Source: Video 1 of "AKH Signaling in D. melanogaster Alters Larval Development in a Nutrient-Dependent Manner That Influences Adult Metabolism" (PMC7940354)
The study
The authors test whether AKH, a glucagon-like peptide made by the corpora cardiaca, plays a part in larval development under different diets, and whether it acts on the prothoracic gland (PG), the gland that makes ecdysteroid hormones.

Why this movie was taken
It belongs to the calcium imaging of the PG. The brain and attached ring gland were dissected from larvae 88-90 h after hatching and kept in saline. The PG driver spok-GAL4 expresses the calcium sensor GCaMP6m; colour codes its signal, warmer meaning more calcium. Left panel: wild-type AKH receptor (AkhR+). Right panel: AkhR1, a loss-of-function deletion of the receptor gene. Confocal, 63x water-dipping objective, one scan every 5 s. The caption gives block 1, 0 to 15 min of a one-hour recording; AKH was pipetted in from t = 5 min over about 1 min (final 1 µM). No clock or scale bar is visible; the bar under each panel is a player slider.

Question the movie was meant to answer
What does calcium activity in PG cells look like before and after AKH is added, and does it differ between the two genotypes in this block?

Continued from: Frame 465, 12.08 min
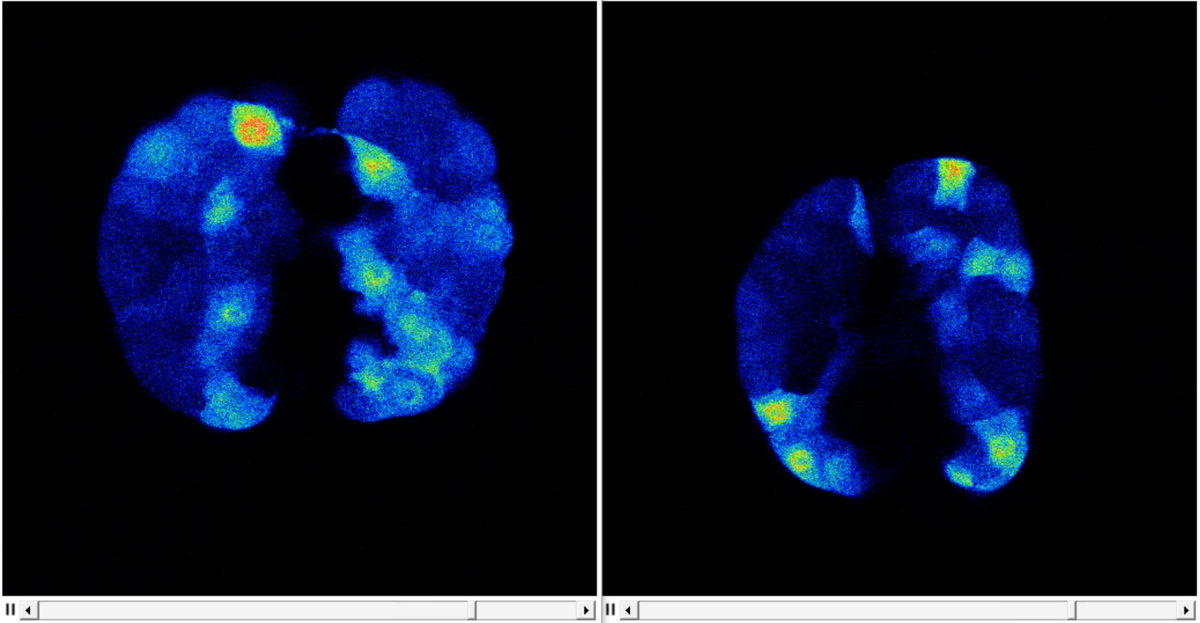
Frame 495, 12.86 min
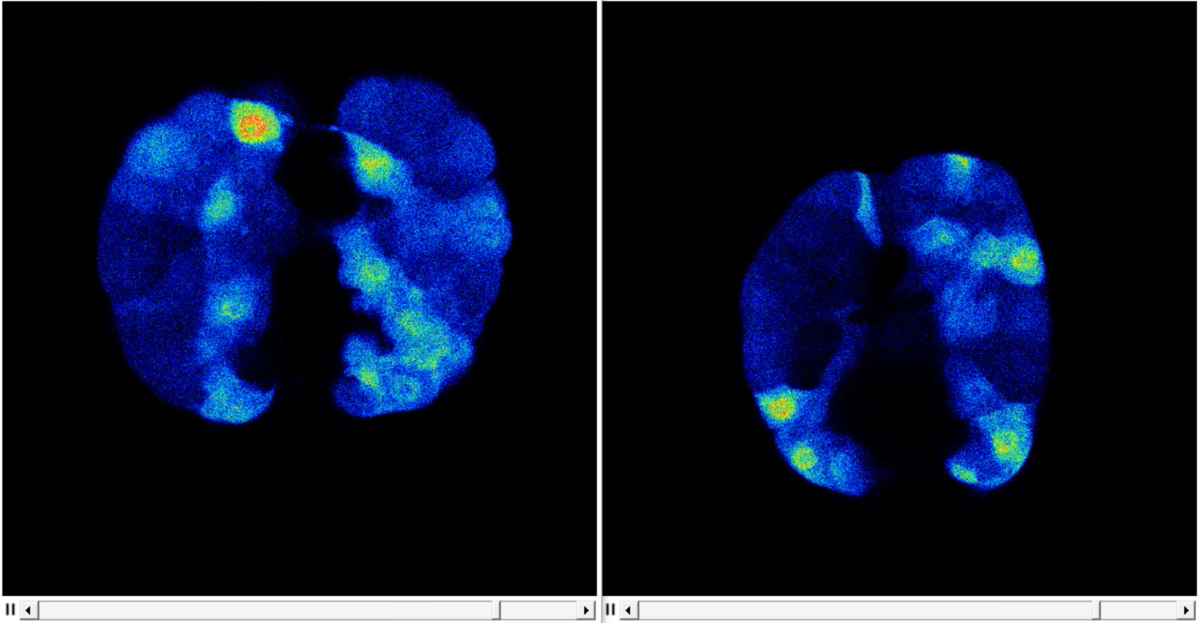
Prothoracic gland cells of both genotypes still show no calcium response, almost seven minutes after AKH should have reached 1 µM. In AkhR+, the midline cells and their quieter neighbours hold their signals, and the thin strand across the anterior midline persists.

The AkhR1 gland moves back and forth. Its anterior cells partly return from their displaced position within several seconds, but its posterior end keeps moving back until about 12.3 min, so the gland lengthens briefly by about 4%, and then recoils. About half a minute after the first displacement the whole gland is displaced again for some 10 s before returning by 12.8 min. In the two strong displacements the anterior edge cell becomes a broad, bright wedge while the lateral cell dims and the cell medial to it narrows; the returns reverse all three. This repeated exchange makes a changing optical section much more likely than a calcium spike in the edge cell. It also argues against one-way settling. Intermittent contraction of attached tissue, perhaps a remnant of the aorta that the ring gland surrounds, is a plausible cause, although disturbance of the preparation remains possible.

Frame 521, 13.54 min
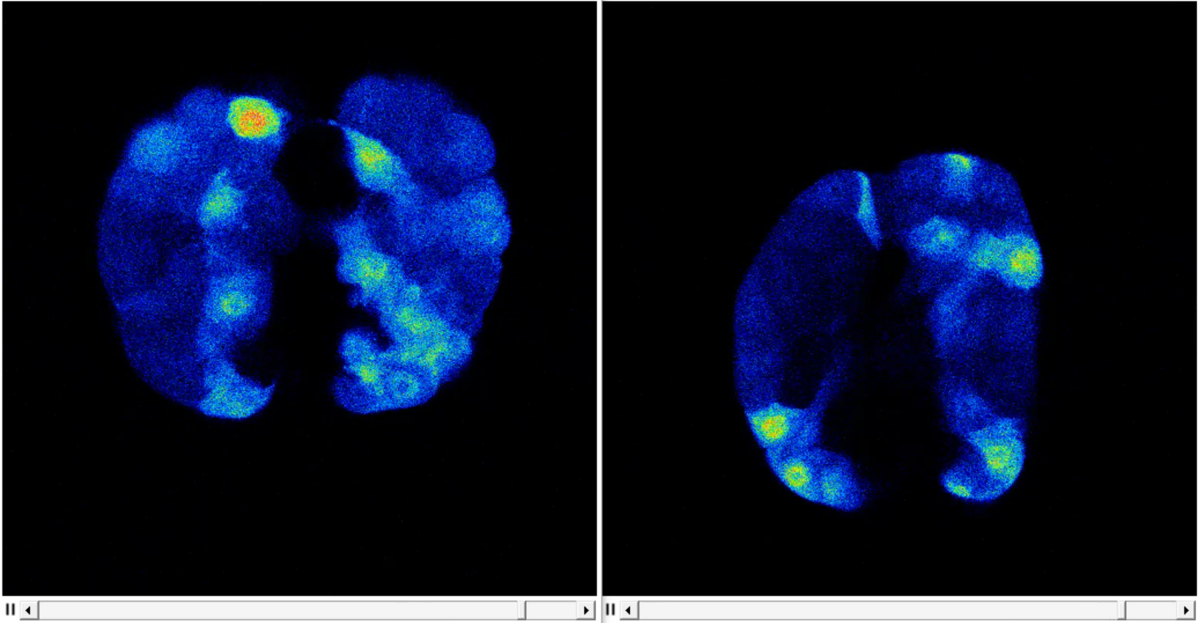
Prothoracic gland cells of both genotypes still show no calcium response about seven and a half minutes after AKH should have reached 1 µM. AkhR+ cells keep their signals as that gland drifts slightly forward, and no quiet cell switches on.

The AkhR1 gland is still for most of the interval, then begins another movement in the last step, roughly a minute after the last strong displacement, so the movements are not evenly spaced. Its posterior bright cells shift backward and the paler cell medial to the lateral cell narrows, as before, but the anterior edge cell stays a small tip and the lateral cell stays bright. The flank steps inward just behind the lateral cell, so the gland probably moved mid-scan, after its anterior part was recorded. Stretching may contribute, because the posterior end also moved back on its own about 70 s earlier. Posterior cells keep their signal while moving, which argues for tissue movement, perhaps from attached muscle, rather than a calcium event.

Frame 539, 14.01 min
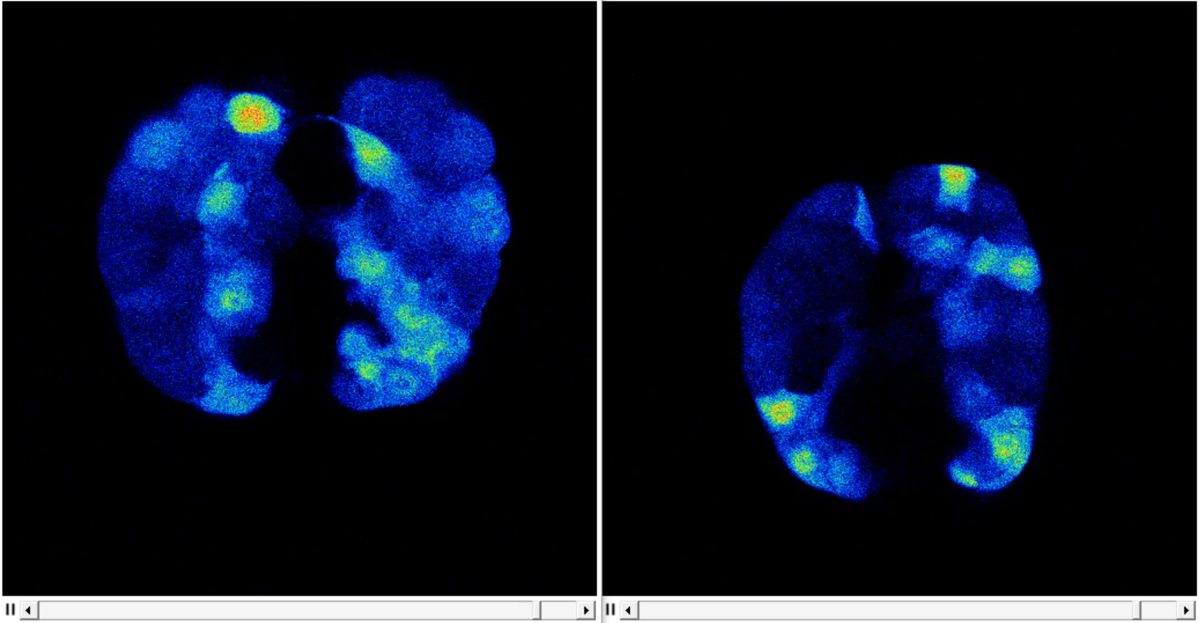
Prothoracic gland cells of both genotypes still show no calcium response about eight minutes after AKH should have reached 1 µM. AkhR+ cells keep their pattern as that gland creeps slightly forward, with no quiet cell switching on.

The AkhR1 gland now moves repeatedly. Within a scan, the flank step is gone and the cell medial to the lateral cell is broad again. Over the next few seconds the anterior end moves backward as the posterior cells move forward; the ends then separate and approach once more. The second lengthening, about 5%, lacks the flank step, so mid-scan displacement alone does not explain it: real stretching or rocking of the gland is likely. Attached muscle is still a plausible cause, but 5 s scans could distort its rhythm.

The anterior edge cell grows and shrinks with these movements, ending broad and bright while the lateral cell dims, which again favours a changing optical section over a calcium spike.

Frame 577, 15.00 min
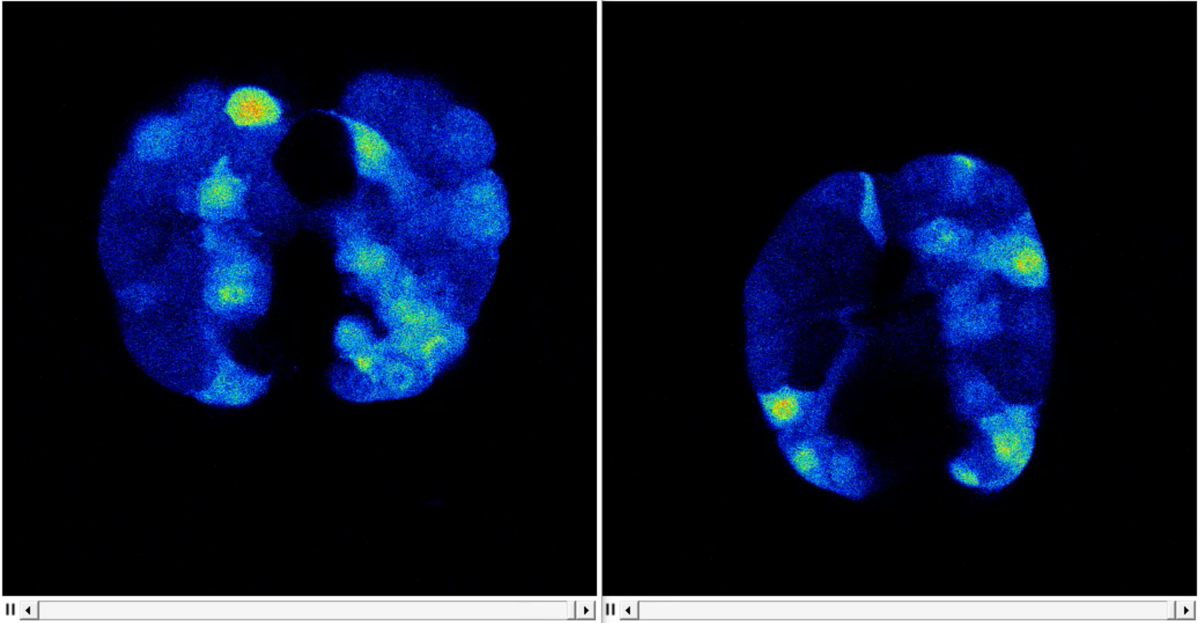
Prothoracic gland cells of both genotypes reach the end of this block without a visible receptor-dependent calcium response, about nine minutes after AKH should have reached 1 µM. In AkhR+, the bright midline cell and its quieter neighbours largely keep their signals as that gland creeps forward, the cell across the midline dims as its outline narrows, and no wave crosses a lobe.

The AkhR1 gland makes one last movement and then lies still for about half a minute. Its anterior edge cell shrinks from a bright wedge to a small tip as the lateral cell brightens. At about 14.24 min the posterior end swings back as far as in earlier bouts, and as it recoils the anterior end moves backward and the edge cell partly recovers before shrinking again. That reversal matches earlier cycles and again favours a changing optical section over calcium spikes. Attached muscle falling quiet is a plausible reason for the stillness.

Across this block, cells differ in steady signal, and the one clear rise after AKH delivery was gland-wide and shared by both genotypes. This weighs against a strong, rapid response through AkhR, but not against a small response hidden in that rise, brief spikes, a cAMP effect or a later response in the remaining 45 minutes. One gland per genotype cannot establish equivalence.

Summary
The prothoracic gland makes ecdysteroids, and calcium is thought to control their vesicle-mediated release (PMC5295594). AKH, made in the same ring gland, could raise PG calcium through AkhR. Before AKH (0 to 5 min), cells in both glands held different GCaMP6m signals with no spikes or waves, while overall signal slowly faded, with a partial recovery in AkhR+ from about 3.75 min. During AKH delivery both glands brightened as a whole: AkhR+ dipped at 5.4 min, then rose to about a fifth above its pre-AKH level by 6.3 min; AkhR1 rose by about a quarter by 5.95 min, while it was being jolted, and partly fell back at once. Both returned to near pre-AKH levels by about 10 min. No quiet cell switched on separately. From 12.03 min the AkhR1 gland moved repeatedly, while its anterior edge cell brightened and its lateral cell dimmed in reversible cycles. Those cycles fit a changing optical section better than calcium spikes.

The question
PG calcium looks uneven but free of spikes before AKH in both genotypes, and no cell spikes on its own afterwards. The only clear change after AKH is the shared rise at 5.4 to 10 min. Because it also occurs without functional AkhR, it cannot be credited to that receptor; pipetting is the likelier cause, through focus or a mechanically evoked calcium rise. The glands also differ in which cells are bright and in movement, but neither difference can be assigned to AkhR. The movie answers partly: no strong, receptor-dependent response is visible within about nine minutes of full dose. The same two glands recorded at 45 to 60 min do show single-cell rises, several in AkhR+ and one obvious one in AkhR1, the clearest lasting about 40 to 60 s. Such events would have been seen here, so this block is quiet by comparison. A small response under the shared rise, or very brief spikes, cannot be excluded, and one gland per genotype cannot show equivalence.

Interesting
First, the shared rise. Its timing and presence in both genotypes are clear; its cause is not. Adding saline without AKH, with a calcium-insensitive red protein in the same cells, would separate focus, mechanical calcium signals and AKH. The red protein would also show whether neighbours that keep distinct signals for 15 min differ in calcium or in sensor amount.

Second, the AkhR1 gland moves in irregular bouts from 12.03 to 14.4 min, lengthening by about 4 to 5% at times. The movement is certain; contraction of attached aorta or other muscle is only plausible. Imaging labelled muscle in more glands of both genotypes, or removing attached tissue, would test this and any link to genotype.

Third, a thin strand bridges the anterior AkhR+ lobes. It is faintly present at 0 min, lost by 5.62 min and back from about 11.4 min, so it probably left and re-entered focus rather than grew. It borders a rounded unlabelled space, perhaps the corpus allatum, which is anteromedial in the ring gland (PMC8867211), or the aorta. I am fairly sure of the refocusing, less of the anatomy. Z-stacks with membrane, corpus allatum and muscle markers would identify both.

